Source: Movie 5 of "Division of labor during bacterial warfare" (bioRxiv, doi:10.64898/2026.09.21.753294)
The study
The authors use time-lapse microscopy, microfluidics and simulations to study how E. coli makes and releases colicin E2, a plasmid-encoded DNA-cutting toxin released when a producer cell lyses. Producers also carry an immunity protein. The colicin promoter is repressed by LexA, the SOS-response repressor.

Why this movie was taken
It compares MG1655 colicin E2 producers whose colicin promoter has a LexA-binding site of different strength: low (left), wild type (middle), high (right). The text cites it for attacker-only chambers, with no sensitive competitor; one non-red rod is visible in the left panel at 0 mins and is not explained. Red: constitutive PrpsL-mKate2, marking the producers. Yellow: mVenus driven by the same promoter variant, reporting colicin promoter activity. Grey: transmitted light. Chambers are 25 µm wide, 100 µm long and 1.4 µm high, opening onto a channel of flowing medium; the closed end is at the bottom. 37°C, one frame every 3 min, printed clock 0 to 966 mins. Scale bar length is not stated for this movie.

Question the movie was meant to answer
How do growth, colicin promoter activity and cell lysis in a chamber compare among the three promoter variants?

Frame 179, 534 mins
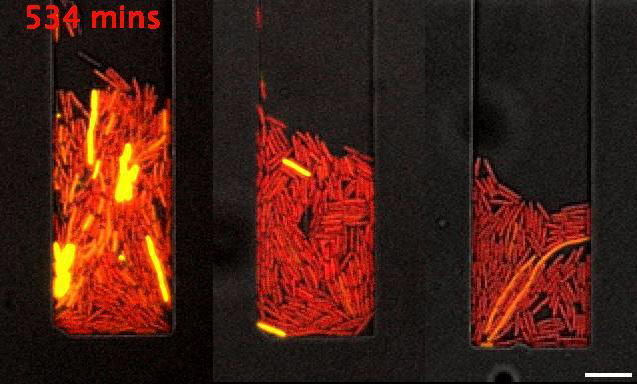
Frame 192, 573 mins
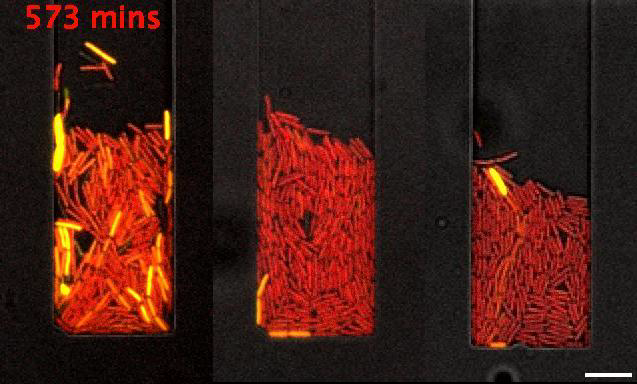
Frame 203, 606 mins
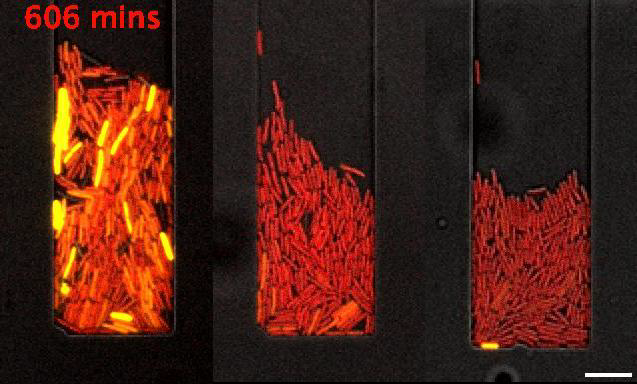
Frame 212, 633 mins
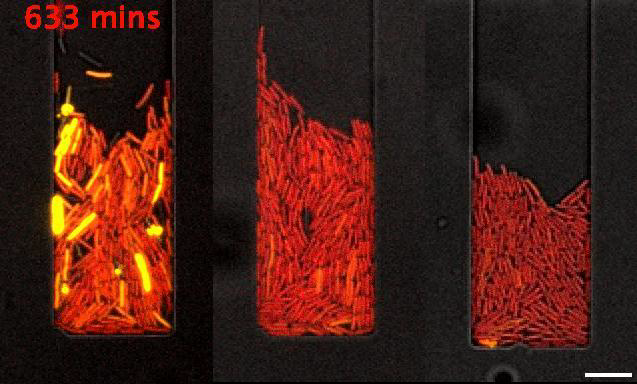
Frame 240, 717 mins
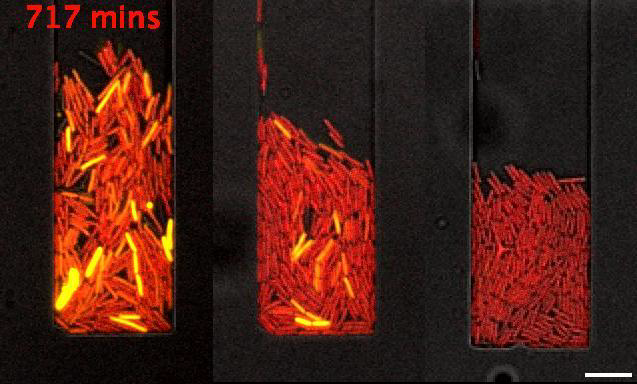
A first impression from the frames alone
Producers divide while the colicin promoter is strongly on, then dim: firing does not commit a cell to lysis. Frames: a producer switches on at about 636-639 mins, brightens, divides by 666 mins, and its front daughter divides again by 675 mins. The chain is bright at 687-690 mins and dimmer by 717 mins. The corner lineage at 525-606 mins also divides and fades. Established: release needs lysis protein, expressed from the same operon. Inference: a post-transcriptional or dose threshold separates promoter firing from lysis, and growth dilutes mVenus once LexA returns. This matters because promoter reporters would then overcount suicidal cells. Not every cell in the chain can be traced by eye.

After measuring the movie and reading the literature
Toxin-making bacteria can switch on and survive
Some E. coli that switch on their toxin gene keep dividing and dilute the signal away instead of bursting, as this paper and earlier work already report.

What cannot be tested comes first. The movies carry one promoter reporter, clipped at display white, so dose, LexA return and lysis-protein translation are unmeasured. What can be seen is fate.

Colicin E2 is released when a producer bursts. The reader claimed that firing does not condemn the cell, and the pixels agree. In the wild-type chamber, 3 of 5 activations studied divided and dimmed without visible debris, one gave mixed fates and one was unresolved. The named founder saturates by 642 min, elongates at the normal rate, divides at 666 min, and its front daughter divides at 675 min. Its rear descendants dim in view. The left bright cell in the chain is a separate activation, and some front descendants were lost.

Dilution is supported in one lineage, in the corner: peak brightness halves in 28.7 min against a length doubling time of 28.9 min. The summed signal is flat only for frames 183-188, still partly saturated, and then falls as dim pixels drop out of the mask, so this is consistent with synthesis stopping rather than proof.

The same view catches a burst. A closed-end cell fires at 227 and divides at 232; after its lower daughter divides at 240, one sister widens and bursts at 254-255 while the other divides and dims.

An automatic count in Movie 2 gave 11 closed-end activations after removing two neighbour halos: 5 dimmed, 4 burst, 2 unresolved. Requiring saturation lowers the dimmers to 2 of 6, so survivors are mostly the weaker ones. Trap-end signal reached 255 in all 4 bursters and none of the 5 dimmers. Movie 1 shows both fates too. This fits a threshold and narrows the reader's 'strongly on'.

The paper states and plots this: activation 'does not commit a cell to rupture', with pulsing, living and lysing cells in Figs 1, 2 and S1. The nearest earlier paper opened, PMC5292716, reports expressers whose daughters switch off. CsrA control offers a post-transcriptional gate, and another paper argues against a colicin concentration threshold; neither is tested here.

What remains is that kin of one active cell took opposite fates in two cases, and in one the survivor was no dimmer at birth. The cases were selected and saturated, and Fig 2I may already show one. The finding is real, repeats, and is already in the source.

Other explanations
Bright cells lysed or washed out and the dim ones are unrelated (the refuting case): under 3% for the rear branch and corner lineage; true for some front descendants. Photobleaching or focus: about 5%; in the same frames other cells brighten and panel medians are steady, but bleaching was not measured independently. mVenus degradation: about 3%; corner decay matches growth, one lineage. Display saturation making modest pulses look strong: partly true; halos and Movie 2 show survivors below bursters. Loss or mutation of the lysis gene in a lineage: about 5%, not excluded individually; sisters of one activation differing argues against it as a general cause.

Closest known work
Nearest: PMC5292716 (opened at passages): time-lapse of colicin A, E2 and E7 reporters; expression rises or falls with division, daughters of expressers become non-expressers, E2 lysis rare or not observed. Same: fire, divide, dim. Differs: agar pads, 10-min frames, no fitted threshold. Left as new: at most the sister split with one bursting, in two cases. PMC4353708 (opened): release depends on lysis-gene expression, not a colicin concentration threshold; this conflicts with a pure dose reading. PMC5916893 (opened): CsrA sets the delay between production and release; in a low-copy reporter strain 67% do not express the lysis gene. PMC5157957 (opened): CsrA-dependent mRNA threshold model. PMC2994835 (not opened): heterogeneous LexA-regulated expression.

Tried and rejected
Peak comparison in the main movie: rejected, all saturate. Founder totals: saturated and merged with the left cell. Movie 2 traces that vanished in one frame (815, 1038, 1116): exits, not fading. x=852 and 1014: halos of neighbours, dropped. Right-wall cell: halo profile contaminated at 229 and end not assigned. Saturated-pixel counts of the sisters at 243 and 246 (right box 26 and 17): spill from the left cell, not used. Against the source's 'about 30 min' from activation to lysis (measured for its two-plasmid strain), the bursting lineage here took 27 frames, 81 min, from first visible signal with divisions between; onset definitions differ, so not claimed as a contradiction.

